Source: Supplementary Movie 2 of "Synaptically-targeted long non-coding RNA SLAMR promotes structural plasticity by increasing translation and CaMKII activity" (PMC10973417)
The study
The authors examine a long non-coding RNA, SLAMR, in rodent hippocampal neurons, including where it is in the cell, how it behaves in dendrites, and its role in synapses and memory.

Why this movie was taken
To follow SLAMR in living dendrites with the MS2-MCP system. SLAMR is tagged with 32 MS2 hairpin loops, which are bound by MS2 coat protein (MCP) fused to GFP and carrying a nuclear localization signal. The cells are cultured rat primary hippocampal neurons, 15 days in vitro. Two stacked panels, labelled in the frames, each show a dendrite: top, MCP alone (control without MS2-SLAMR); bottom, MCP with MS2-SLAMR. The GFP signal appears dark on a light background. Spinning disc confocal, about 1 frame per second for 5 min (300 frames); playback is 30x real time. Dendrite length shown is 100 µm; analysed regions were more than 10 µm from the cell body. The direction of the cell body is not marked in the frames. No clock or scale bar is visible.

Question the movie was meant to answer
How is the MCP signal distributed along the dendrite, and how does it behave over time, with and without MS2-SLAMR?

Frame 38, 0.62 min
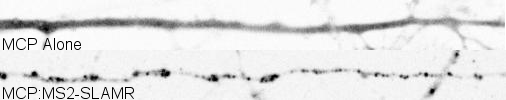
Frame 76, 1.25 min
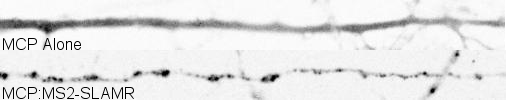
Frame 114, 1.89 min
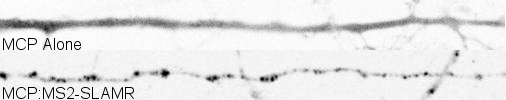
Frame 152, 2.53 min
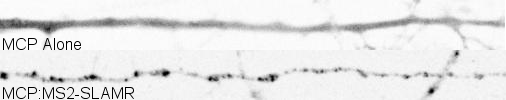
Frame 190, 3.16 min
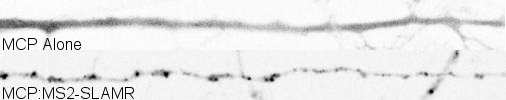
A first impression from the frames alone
Two neighbouring clusters release and receive granules, with traffic in both directions. One granule goes from the smaller to the larger cluster in about 47 s, and later one leaves the larger cluster the opposite way and parks in the gap. Inference: the clusters could share a local pool of SLAMR and redistribute it between neighbouring sites rather than each being supplied from the cell body. Such sharing could matter if the sites are near synapses, which the movie does not show.

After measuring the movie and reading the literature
RNA granules hop between dendrite clusters
In one nerve-cell branch, one tagged RNA particle moved from a bead string beside a cluster of particles to a neighbouring cluster, and a brighter particle later came part of the way back; the paper already plots this two-way, stop-and-go traffic, and it does not show that the clusters share a local pool.

What cannot be settled comes first. Whether two clusters share a pool needs one cluster to be marked and followed, which this movie does not allow. The nearest available test, balancing signal lost and gained, came out unclear: the larger cluster hardly changes when a granule leaves it.

What is seen is modest and real. One granule leaves a short bead string beside the smaller cluster at about frame 20, pauses for 16 s in the gap and reaches the edge of the larger cluster at about frame 63, roughly 6 µm in 45 s. From about frame 164 another leaves the larger cluster the opposite way, glides 2.4 µm at 0.07 µm/s and parks. So 1 of 2 tracks connects the two sites. At the same spot the second is 2.9 times brighter, so it is not the first returning unchanged, although merging inside the cluster is possible. The first also passes over resident spots, and both rest where another neurite crosses, so its unbroken identity is inferred.

The pair is not isolated. An automated count with a shuffled null found both tracks, 6 other detections in the gap, and 7 and 8 on the outer flanks, in both directions. I did not show any particle crossing a whole cluster. The count also gave 6 weak detections in this movie's control panel and none in that of Movie 1, against 26 in matched SLAMR windows, where slow tracks are counted more than once. By eye, stop-and-go tracks are clear in 8 of 9 reporter panels of four other movies and in 0 of 2 controls. Two-way exchange between the same two clusters was not established in any of the four.

The best account is therefore ordinary patrolling: granules leave a stop, travel either way and stop again. Motors and docking sites are not tested here, and the unusually slow return is unexplained.

The paper already plots this. Supplementary Fig. S2C is this dendrite's kymograph, with an outward arrowhead beside the first track and the return visible but unmarked. Fig. 2 counts the same kinds of track, and Supplementary Figs S3 and S6 show more. The text invokes the sushi-belt model and redirection from occupied spines. The nearest earlier work, on Rgs4 RNA, reports granules visiting several synapses without permanent anchoring. Only a preference for neighbours would be new, and I give that 4%.

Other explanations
1) Neighbouring sites share a common local pool: about 0.07. For: 1 of 2 tracks goes from one site to the next. Against: T2 does not reach the other site; T1 left the adjoining bead string, not the compact cluster; traffic also occurs on the outer flanks; totals do not balance. Preference for the neighbour over other destinations: untested.
2) One granule returning unchanged: about 0.02. Against: T2 is 2.9 times brighter at the same place. T1 merging with a resident and leaving as T2 remains possible and is not tested.
3) Separate particles overlapping or handing over, or particles of the crossing neurite: about 0.06. For: T1 crosses resident spots; pause and parking points lie on the crossing. Against: both tracks follow the horizontal process outside the crossing.
4) Imaging artefact: under 0.01. Drift at most 0.25 px, neighbours static.
Caution on meaning, not on motion: the process is mostly 3-4 px wide against 6-7 px for most of the control, and there is no synaptic marker, so 'clusters' may be swellings or reporter build-up.

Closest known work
Nearest opened: PMC6639396, Rgs4 MS2 reporter: two-way patrolling, docking and undocking at PSD-95 sites, no irreversible anchoring, visits to multiple synapses. Same method and behaviour, different RNA. What is left as new beyond it and the source: only a possible preference for neighbour-to-neighbour exchange, which is untested.
PMC10973417 (source, opened): same dendrite and tracks; does not describe cluster-to-cluster transfer.
PMC8020670 (opened): endogenous mRNAs alternate confined and active movement, with apparent fusion events.
PMC10946522 (opened): beta-actin and Arc particles as runs and rests, both directions.
PMC10914971 (opened): BDNF mRNA; MCP alone aggregates by 22-24 h (source imaged at 12-20 h).
PMC2908741 (not opened, abstract only): synaptic vesicle superpool across presynaptic terminals; similar sharing idea, different cargo and compartment.

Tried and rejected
Cluster mass accounting: does not balance. T2 as T1 unchanged: rejected on brightness. Drift, frozen frames, saturation: rejected. Automated track count: run after the first draft; it recovers T1 and T2 but counts slow tracks repeatedly, and gives 6 weak detections in the Movie 2 control, so my earlier flat statement that the controls have none was narrowed. My earlier phrase that tracks run through both clusters was also narrowed to traffic on the flanks and in the gap. Literature searches for local RNA exchange between dendritic sites found no direct report, within a limited search.

